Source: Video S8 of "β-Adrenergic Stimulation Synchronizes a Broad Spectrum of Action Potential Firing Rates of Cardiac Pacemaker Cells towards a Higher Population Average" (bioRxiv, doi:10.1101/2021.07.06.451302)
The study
The authors enzymatically isolate single sinoatrial node (heart pacemaker) cells from male guinea pigs and image calcium in each cell before and during β-adrenergic stimulation. They include spontaneously active cells whatever their basal rate.

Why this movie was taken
It is the stimulated half of a before/during pair (Video S7 is the basal recording), an example from the slow end of the basal-rate range. Single grayscale panel, one cell loaded with the calcium indicator Fluo-4 (brighter when calcium rises), bathed in 1 µM isoproterenol; recordings were made about 5 min after drug onset, at 35°C. Whole-cell flashes are read as action-potential-induced calcium transients; small local signals can be local calcium releases. Widefield camera, 63x oil lens, 100 frames/s; the video is stated to last 5.96 s (597 frames, only about half distinct). No clock or scale bar. The paper does not identify the very bright round object at the top edge or the small bright spots at left.

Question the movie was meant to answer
What calcium activity does this cell show during β-adrenergic stimulation, and with what timing between whole-cell transients?

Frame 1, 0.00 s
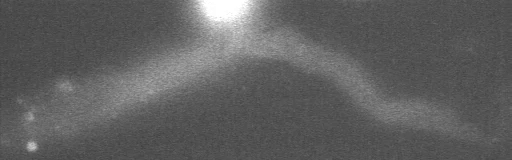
This is a single guinea-pig sinoatrial node cell, a long, slender pacemaker myocyte that bends near its middle and tapers toward one end. From other work, such cells pace themselves through two coupled systems. During diastole, ryanodine receptors on the sarcoplasmic reticulum release small local puffs of calcium, and sodium-calcium exchange turns these into inward current. That current joins the funny current and the calcium channel currents to bring the membrane to threshold. The action potential then opens L-type channels and triggers release along the whole cell, after which SERCA and the exchanger clear the calcium. Isoproterenol, acting through β-receptors, cAMP and PKA, normally speeds channel gating, calcium pumping and release, shortening the interval between beats. The question is how far that holds for a cell from the slow end of the basal range.

Here Fluo-4 is dim and fairly even along both arms, with no distinct local release standing out, so the cell is probably in diastole, its calcium low between transients; a single frame cannot exclude the tail of a decay. The grain in the close-up is mostly camera noise. The saturated round body against the cell's bend is unidentified, possibly a dying, calcium-overloaded cell, and its glare hides calcium in the adjoining cytoplasm.

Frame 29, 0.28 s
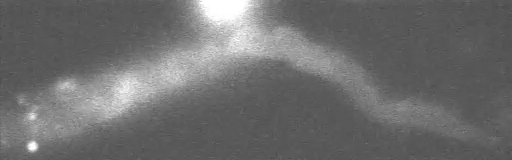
The cell is leaving diastole, and local calcium release builds up in steps. Fluo-4 creeps up along both arms during the first 0.2 s. Part of that rise is the recording settling, because cell-free background brightens too, but discrete patches stand out from it. One appears partway along the broader arm at about 0.09 to 0.11 s and fades by 0.14 s, and another in the near part of the tapering arm at about 0.17 to 0.20 s. Calcium then climbs steeply from about 0.22 s, first at the bend, and by 0.28 s a strong patch sits in the broader arm with weaker ones toward the bend, while the tapering arm beyond its near part stays dim.

Clusters of ryanodine receptors are therefore probably releasing calcium one after another, then almost together. The early patches came while most of the cell was still quiet, so they are local releases. The steep rise at 0.28 s could be merged late-diastolic release, whose exchanger current would push the membrane toward threshold, or the first milliseconds of an action-potential transient. An action potential should light both arms almost together. Calcium did not decline beforehand, so the earlier diastolic reading holds better than a decay tail.

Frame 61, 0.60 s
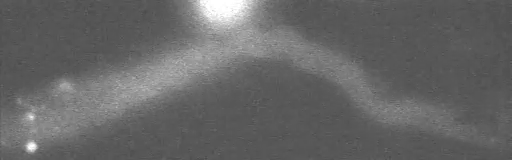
The cell fires its first whole-cell transient of the movie. By 0.33 s Fluo-4 saturates along most of the broader arm and bend, and the tapering arm is bright to its tip, as expected when an action potential opens L-type channels and triggers ryanodine receptors throughout the cell. The patches at 0.28 s therefore led into this beat. Whether those were late-diastolic releases or the transient's uneven first milliseconds stays open, because the upstroke comes at about 0.31 s.

The myofilaments respond: the ends are drawn furthest inward at about 0.37 s, some 60 ms after the upstroke, and have largely re-lengthened by 0.43 s. The small spots at the far end move with the cell, so they appear attached to it.

Calcium clears in two stages. It falls steeply to about 0.44 s, holds nearly level to about 0.52 s, then drops again to near its diastolic level by 0.60 s. The shoulder outlasts the movement, so contraction does not explain it; continued entry or release late in the action potential, balancing removal, is one guess. SERCA and sodium-calcium exchange probably do the clearing, with PKA relieving phospholamban's brake on SERCA. A stretch of the broader arm brightens slightly at about 0.50 s, during the shoulder. One transient gives no interval.

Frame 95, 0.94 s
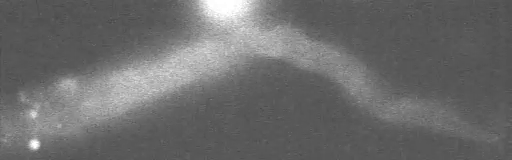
The cell is nearing its second beat, and local calcium release builds up first. Calcium stays low from 0.60 to about 0.80 s. A small release then lights at the bend at 0.82 to 0.84 s and spreads both ways along the cell, while a separate patch appears partway along the broader arm at about 0.88 s. Both grow until, at 0.94 s, calcium is up through most of the broader arm and past the bend, though not to the earlier saturating level, and both ends lag.

The spreading edges fit ryanodine-receptor clusters recruiting their neighbours by calcium-induced release, as described for local releases in pacemaker cells (PMC11592670). Release begins about 0.1 s before the broad rise, which favours late-diastolic release over an action potential already under way, and makes that reading likelier for the first beat too. Probably SERCA has refilled the stores, and exchanger current driven by these releases is helping the membrane toward threshold. Whether 0.94 s is merged local release or the start of the action-potential transient is unclear; if a full transient follows at once, the interval is roughly 0.65 s.

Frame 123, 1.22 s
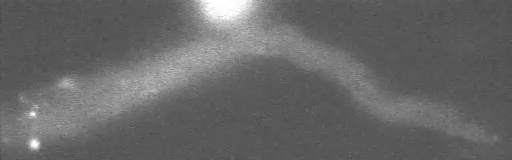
The cell completes its second beat. By 0.99 s Fluo-4 saturates or nearly so along both arms, so the local release and broader rise up to 0.94 s led straight into a whole-cell transient, as would happen when an action potential opens L-type channels and recruits ryanodine receptors throughout. The same patch-then-flash order has now preceded both beats, which supports a role for late-diastolic release in reaching threshold, though without a voltage record it does not prove one.

The two upstrokes are about 0.65 s apart, or roughly 92 beats per minute. One interval cannot show how regular the rhythm is.

Contraction again trails calcium: both ends are drawn furthest inward at about 1.02 s, when calcium is already falling, and have nearly re-lengthened by 1.08 s. Calcium drops steeply until then, holds nearly level from about 1.10 to 1.16 s, then falls again to 1.22 s, so this transient also clears in two stages, probably through SERCA and sodium-calcium exchange. Part of the broader arm brightens briefly at about 1.14 s, where the first diastolic patches arose; it could be a small release during the shoulder.

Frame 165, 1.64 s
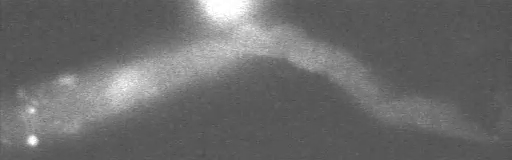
The cell spends the first part of this interval in diastole, then local calcium release builds toward what is probably its third beat. Fluo-4 finishes falling after 1.22 s and is lowest near 1.35 to 1.40 s. A short streak along the broader arm at about 1.45 s, and weak patches toward the bend at 1.50 to 1.54 s, look like the first small releases. The bend then brightens steadily from about 1.57 s, and by 1.62 s a second strong patch grows partway along the broader arm. By 1.64 s both are bright and the adjoining tapering arm is raised, while the tip is only slightly up.

This is the third time release in much the same regions has followed a quiet diastole. Ryanodine-receptor clusters there may be denser or better loaded, making them fire first once SERCA has refilled the stores. The growth over at least 0.07 s favours local release, although at 1.64 s itself an action-potential transient may just be starting.

No whole-cell flash or shortening has appeared yet: the attached spots still sit at their resting position. The second interval is therefore already about 0.68 s, slightly longer than the first.

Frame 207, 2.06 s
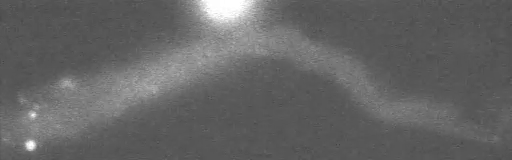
The cell completes its third beat, then returns to diastole. The strong patch at 1.64 s gives way by 1.71 s to near-saturating calcium along both arms, so all three beats have now gone from local patches to a whole-cell flash. That consistency supports late-diastolic ryanodine-receptor release helping the membrane reach threshold, although the patches could still be an uneven start to the transient.

The ends are already drawn well inward at 1.71 s, and shortening lagged the flash in earlier beats, so this upstroke probably came soon after 1.64 s. The second interval is about 0.7 s (0.65 to 0.77 s), compared with 0.66 s for the first, so any slowing is within sampling error.

The cell has largely re-lengthened by 1.78 s as calcium falls steeply, then calcium drifts down to about 1.99 s, probably through SERCA and sodium-calcium exchange. No clear new release appears by 2.06 s, as stores probably refill. The bright spot at the broader arm's edge persists throughout, so it is probably a fixed structure, not a release.

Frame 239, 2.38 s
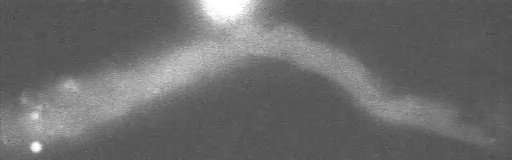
The cell fires its fourth beat, and local calcium release begins well before it. A patch partway along the broader arm brightens by 2.11 s and partly fades by 2.17 s as the bend brightens. By 2.22 s both regions are elevated, while the tapering arm stays dim. Release therefore precedes the whole-cell flash at 2.27 s by at least 0.1 s, too long for an uneven action-potential upstroke, so for this beat late-diastolic ryanodine-receptor release is the stronger reading.

The interval from the third upstroke is about 0.6 s (0.51 to 0.63 s), shorter than the second interval of about 0.7 s, so the rhythm varies somewhat. Clear release also came sooner after the preceding beat, as expected if faster store refilling helped bring the membrane to threshold earlier, though this is only a correlation.

Shortening peaks at 2.33 s as calcium falls. By 2.38 s the cell has mostly re-lengthened, with calcium still above its diastolic level.

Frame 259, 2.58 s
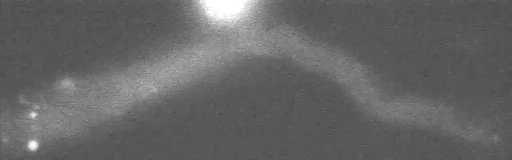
The cell relaxes from its fourth beat into early diastole. Fluo-4 stays nearly level along both arms from about 2.40 to 2.47 s, then falls more quickly to about 2.56 s, the same two-stage clearance seen after the first two beats. SERCA is probably returning most of this calcium to the sarcoplasmic reticulum while sodium-calcium exchange expels the rest; the frames cannot separate the two. The exchanger's inward current during this removal would itself contribute to early diastolic depolarization.

Re-lengthening is all but complete by about 2.45 s, when the attached spots and the tapered tip settle outward. The myofilaments thus relax before the second fall in calcium, so that fall is not a by-product of movement.

No release stands out by 2.58 s. Small bright points near the lower edge of the broader arm sit where they sat in earlier diastoles, so they are probably fixed structures. At about 0.3 s after the upstroke this quiet is expected: the stores are probably still refilling.

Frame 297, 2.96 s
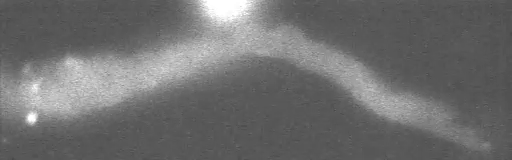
The cell fires its fifth beat after another diastole of building local calcium release. A clear patch appears in the broader arm at 2.71 s and weakens by 2.77 s. By 2.83 s calcium is up along much of that arm, at the bend and in the near part of the tapering arm, while the tip stays dim. Near-saturating Fluo-4 follows along the cell by 2.90 s. As in the fourth beat, release leads the flash by over 0.1 s, which favours ryanodine-receptor clusters firing in late diastole and probably driving exchanger current, rather than a slow upstroke.

The upstroke comes at about 2.86 s, about 0.61 s after the fourth. The four intervals average about 0.64 s, or 94 beats per minute, with modest variation.

Contraction takes a different form this time. The broader arm's far end, with its attached spots, swings sideways by more than the arm's own width at about 2.93 s, about three times as far as in earlier beats. That end may have briefly lost its hold on the substrate, so that shortening bent the arm. The swing carries bright cytoplasm outside its usual outline, so it says nothing about a larger transient. By 2.96 s calcium has fallen sharply but is still above diastolic, and the arm is only starting to swing back.

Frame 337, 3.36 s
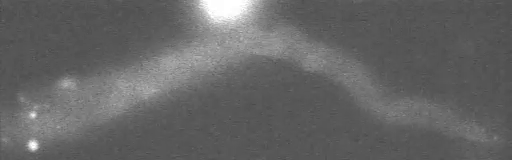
The cell relaxes from its fifth beat and passes through diastole, with local calcium release perhaps just starting again at the end. Fluo-4 falls most between 2.96 and 3.03 s, then drifts down to about 3.23 s, as cytosolic calcium is probably returned to the stores by SERCA and expelled by sodium-calcium exchange. The myofilaments relax alongside: most re-lengthening is done by 3.03 s and the rest by about 3.16 s. The bright spot on the broader arm's edge rides with this movement and stays lit through diastole, again fitting a fixed structure rather than a release.

Slight brightening near the bend at 3.29 s, then partway along the broader arm and in the near part of the tapering arm at 3.36 s, is weak but lies near earlier release sites. It comes about 0.5 s after the upstroke, close to when clear release preceded the last two beats. These are probably early ryanodine-receptor releases, though grain is not excluded. No sixth flash has appeared yet.

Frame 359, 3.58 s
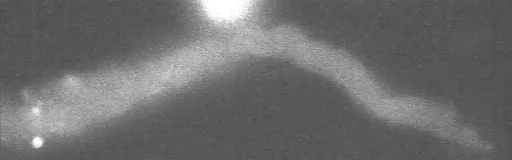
The cell fires its sixth beat, again preceded by growing local calcium release. The weak brightening at 3.36 s strengthens by 3.40 s into a clear patch partway along the broader arm, which supports reading it as early ryanodine-receptor release rather than grain. The patch broadens by 3.43 s while the broader arm's far end and the tapered tip stay dim.

By 3.47 s calcium is up along most of the cell, possibly the first milliseconds of the action-potential transient, and by 3.51 s Fluo-4 nearly saturates along both arms. Release thus leads the flash by about 0.1 s, as in the previous two beats, consistent with exchanger current helping the membrane reach threshold.

The interval is about 0.64 s (0.57 to 0.68 s), and the five intervals average roughly 0.64 s, or 94 beats per minute, with no clear drift. The ends are strongly drawn in from 3.51 to 3.54 s. By 3.58 s the cell has partly re-lengthened as calcium falls steeply, still above its diastolic level.

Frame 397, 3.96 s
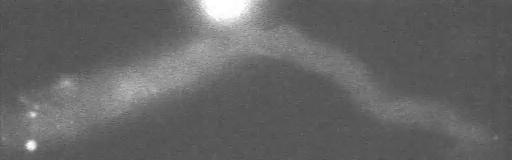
The cell relaxes from its sixth beat, passes through diastole and begins releasing calcium locally again. Fluo-4 fades along both arms, fastest up to about 3.60 s, more slowly across a brief shoulder, then down to its diastolic level by about 3.83 to 3.90 s, as SERCA and sodium-calcium exchange probably clear the cytosol. Most re-lengthening is done by 3.62 s, when the tapered tip and the attached spots have moved outward, so the myofilaments again relax while calcium is still falling.

A tiny bright point near the lower edge of the broader arm at 3.83 s sits where it sat in earlier diastoles, so it is probably a fixed structure. By 3.94 to 3.96 s a clear patch stands out partway along that arm, close to where release preceded earlier beats, while most of the tapering arm stays dim. This recurrence supports a favoured cluster of ryanodine receptors that fires once its store has refilled. It comes about 0.45 to 0.5 s after the sixth upstroke, similar to recent beats. No seventh flash or shortening has appeared yet, so this patch is local release so far.

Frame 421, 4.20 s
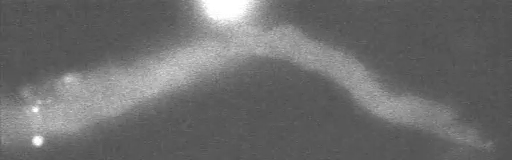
The cell fires its seventh beat, with local calcium release again leading. The patch at 3.96 s partly fades by 4.00 s, while release brightens nearer the bend, most clearly by 4.04 s. By 4.08 s calcium is up along most of the broader arm to the bend, yet most of the tapering arm stays dim. This could be one ryanodine-receptor cluster recruiting its neighbours by calcium-induced release, or separate sites firing in turn.

Both arms flash by 4.12 s, the broader one saturating, as expected when an action potential recruits release throughout. Release leads by about 0.15 s, again favouring a late-diastolic contribution, probably through exchanger current.

The interval is about 0.61 s (0.57 to 0.69 s). The six now average roughly 0.63 s, or 95 beats per minute, so the pace holds with modest variation. Shortening peaks at 4.16 s as calcium already falls. By 4.20 s the cell has partly re-lengthened, with calcium still above diastolic.

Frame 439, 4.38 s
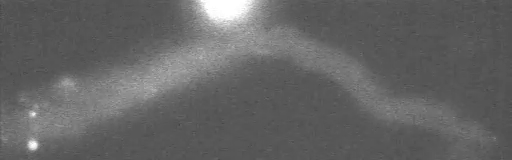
The cell relaxes from its seventh beat into early diastole. Fluo-4 falls along both arms from 4.20 to 4.38 s without a whole-cell rise, pausing briefly near 4.24 to 4.28 s as after earlier beats, while SERCA and sodium-calcium exchange probably clear the cytosol. The tapering arm looks dimmest by the end, while the middle of the broader arm stays brighter. That arm may simply be thicker there, or its calcium may fall more slowly.

Most remaining re-lengthening is over by about 4.26 s, when the attached spots and tapered tip have moved outward. The myofilaments thus relax well before calcium finishes falling, as after earlier beats.

Faint points near the lower edge of the broader arm, visible from about 4.32 to 4.38 s, sit in the same places as the weak signals at 2.58 and 3.83 s. They are therefore probably fixed structures showing as calcium falls, not ryanodine-receptor releases. At only 0.2 to 0.3 s after the upstroke, no late-diastolic release has begun.

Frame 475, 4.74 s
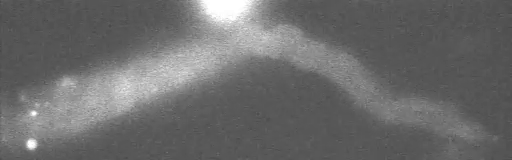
The cell finishes diastole and builds up local calcium release toward what is probably its eighth beat. Fluo-4 is low until about 4.50 s. A patch partway along the broader arm then brightens, peaks near 4.57 s and is largely gone by 4.62 s. While it is still bright, weaker release begins at the bend and in the near part of the tapering arm. The bend release keeps growing, spreading along the broader arm from about 4.62 s, and a further site lights lower along that arm by 4.68 s. By 4.74 s calcium is up through most of that arm and across the bend, with the tapering arm lagging.

The first sites start at separate places almost together, so they did not arise by spread from one origin, whereas the later growth from the bend looks like clusters recruiting their neighbours by calcium-induced release. Exchanger current from these releases probably adds up late in diastole. The 4.74 s rise is probably already the start of an action-potential transient.

No flash or shortening has appeared, so this interval is already about 0.65 s. The faint spot at the broader arm's lower edge keeps reappearing in one place, so it is probably a fixed structure rather than a release.

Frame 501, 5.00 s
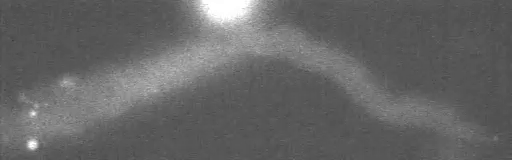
The cell completes its eighth beat and relaxes toward diastole. By 4.78 s Fluo-4 is near saturation over much of the broader arm and the bend, and the tapering arm, which lagged at 4.74 s, is bright to its tip. This is as expected when an action potential recruits ryanodine receptors throughout. The upstroke comes at about 4.75 s, so local release, which began at about 4.55 s and grew without a break at the bend, leads the flash by about 0.2 s, again favouring a late-diastolic contribution.

The interval is about 0.66 s. The seven average 0.64 s, or 94 beats per minute. Since the shortest interval, of about 0.59 s between the third and fourth beats, each has been slightly longer than the last, so the cell may be slowing a little.

The ends are already drawing in at 4.78 s and are furthest in at 4.82 s, as calcium falls. Most re-lengthening is over by 4.87 s. Calcium then stays nearly level to about 4.95 s and falls again to 5.00 s, probably through SERCA and sodium-calcium exchange, so clearance again has two stages. No clear new release has begun.

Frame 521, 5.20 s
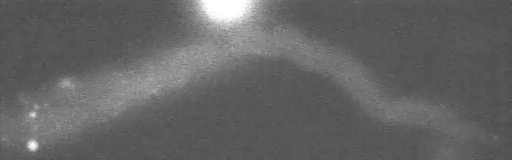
The cell stays in diastole, with cytosolic calcium still declining slowly. Fluo-4 dims slightly along both arms from 5.00 to 5.20 s, and the tapered tip is now barely above background. No patch brightens and spreads as it did before earlier beats, and the cell ends stay essentially still, so the myofilaments are relaxed.

SERCA is probably still refilling the stores while sodium-calcium exchange removes the remainder. Ryanodine receptors probably stay quiet until those stores are loaded enough and the channels have recovered from the last release; the movie cannot tell these two limits apart.

By 5.20 s about 0.44 s has passed since the eighth upstroke, close to when clear local release began before the last several beats, so this silence is not yet unusual. A tiny spot at the broader arm's lower edge, visible on and off and again at 5.20 s, stays in one place without growing, which again fits a fixed structure rather than release.

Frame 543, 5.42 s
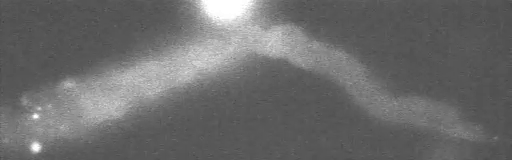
The cell ends diastole with local calcium release that recruits several sites in turn, and it is starting its ninth beat. Release begins near the bend from about 5.22 s and in the near part of the tapering arm from about 5.26 s, where a clear patch peaks at about 5.30 s and then fades. Faint release runs along the broader arm by 5.30 s, and a strong patch appears partway along it at about 5.32 s, joined by a strong one at the bend by 5.34 s. The broader-arm release extends toward the far end by 5.38 to 5.42 s, while the bend release advances into the tapering arm. These shifting fronts suggest ryanodine-receptor clusters recruiting neighbours by calcium-induced release, as short local waves, though sites firing in turn could look similar.

At 5.42 s most of the broader arm is bright, the tapering arm is raised to its tip and the attached spots have moved slightly inward, so an action-potential transient has probably begun, though without saturation yet. The first release came about 0.5 s after the eighth upstroke, as in earlier beats. If the upstroke is now starting, the interval is about 0.67 s, so here the build-up from first release to flash takes about 0.2 s, at the long end of its range.

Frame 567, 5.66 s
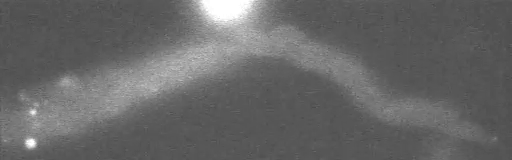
The cell completes its ninth beat and relaxes into early diastole. By 5.46 s Fluo-4 is near saturation over most of the broader arm and the bend, and the tapering arm is bright almost to its tip, as expected when an action potential recruits ryanodine receptors throughout. The upstroke comes at about 5.43 s, so local release near the bend and in the near tapering arm leads the flash by about 0.2 s.

The interval is about 0.68 s. The eight intervals average 0.64 s, or about 94 beats per minute, and the last six lengthen step by step from about 0.59 to 0.68 s, a modest slowing.

Shortening peaks at about 5.50 s, when calcium is already falling. As in the fifth beat, the broader arm's far end swings far sideways, by roughly twice as much as in most beats, and returns slowly after the tip has re-lengthened by about 5.56 s; that end is probably weakly held. The rounded spot on the broader arm's edge rides with the swing and stays lit, again fitting a fixed structure.

Calcium drops steeply to about 5.55 s, holds nearly level to about 5.63 s, then begins its second fall, as SERCA and sodium-calcium exchange probably clear the cytosol. No clear new release has begun, as expected only about 0.2 s after an upstroke.

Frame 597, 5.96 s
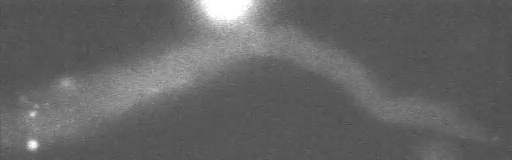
The cell spends the movie's last 0.3 s in diastole, its calcium settling low before local release begins again. Fluo-4 finishes falling along both arms by about 5.80 s and then levels off, while the cell ends barely move, so the myofilaments are relaxed. SERCA and sodium-calcium exchange have probably completed most of the clearance.

From about 5.88 s weak brightenings appear in the near part of the tapering arm and partway along the broader arm, and by 5.95 s along the broader arm's lower edge and at the bend. They are small but lie in the regions that released before earlier beats, and come about 0.45 to 0.5 s after the ninth upstroke, the usual delay. They are probably first ryanodine-receptor releases of the next cycle, though no tenth flash falls within the recording.

Overall, under isoproterenol this cell fires nine whole-cell transients about 0.64 s apart, with intervals lengthening modestly over the last six, each preceded by local calcium rises at several sites. This supports late-diastolic release contributing to pacing, but without membrane voltage the movie does not show what triggers each beat.

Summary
Known from other work, pacemaker cells combine membrane currents with calcium release: late-diastolic ryanodine-receptor releases drive sodium-calcium exchange current, helping the membrane reach threshold, in guinea pig as in rabbit (PMC5612473). The action potential then recruits release cell-wide, and SERCA and the exchanger clear the calcium.

Here, under isoproterenol, the cell fires nine whole-cell transients, with upstrokes near 0.31, 0.96, 1.66, 2.26, 2.86, 3.47, 4.09, 4.75 and 5.43 s. Each lasts about 0.09 s at half height, and calcium then clears in two stages: a steep fall, a short shoulder at about 0.15 to 0.2 s after the upstroke, and a second fall. Shortening peaks about 60 ms after the upstroke and largely reverses before the second fall.

Local release precedes every flash, by roughly 0.1 to 0.2 s. It starts about 0.44 to 0.52 s after the preceding upstroke, partway along the broader arm, at the bend and often in the near part of the tapering arm, and in several beats spreads outward from the bend. The movie ends as weak release is starting again.

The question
The cell shows rhythmic whole-cell transients with clustered local releases late in each diastole. The eight intervals are about 0.65, 0.70, 0.59, 0.61, 0.61, 0.62, 0.66 and 0.68 s, each good to about 0.02 s. They average 0.64 s, or 94 beats per minute. The last six lengthen step by step, a modest slowing whose cause is unknown.

In the basal recording (Video S7) the transients come at about 0.83, 3.07 and 5.50 s, so the intervals are 2.24 and 2.43 s, or about 26 beats per minute. The cell therefore beats about 3.6 times faster in the drug. Basal local releases are small, scattered and weak, without the strong build-up seen here. Whether release triggers each beat stays unanswered without voltage.

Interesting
1. Release favours the broader arm, the bend and the near part of the tapering arm, while the tapering tip usually stays quiet until the flash. Those regions may hold denser ryanodine-receptor clusters or better-loaded stores. The pattern is fairly certain, though cell thickness and glare may exaggerate it; the cause is a guess. Test: confocal imaging with ryanodine-receptor staining of the same cell, plus caffeine for store load.

2. First release comes at a similar delay in every cycle, yet before the eighth and ninth beats the build-up from first release to flash takes about 0.2 s, against 0.12 to 0.16 s before the fourth to seventh. The late lengthening of the interval may therefore reflect slower recruitment or slower membrane depolarization more than slower store refilling. Confidence is moderate, because weak early releases are hard to time. Test: voltage recording with calcium imaging, then partial ryanodine or funny-current block.

3. In the fifth and ninth beats the broader arm's far end swings sideways two to three times as far as usual. This, rather than a larger calcium transient, explains why those flashes reach furthest beyond the arm's edge in the kymograph. The end is probably weakly attached. Test: image with contraction blocked.

4. The shoulder in the decay appears in both arms and also in the basal recording, so it is not an effect of the drug alone. It may mark the end of the action potential or of late release; this is a guess. Test: simultaneous voltage recording.

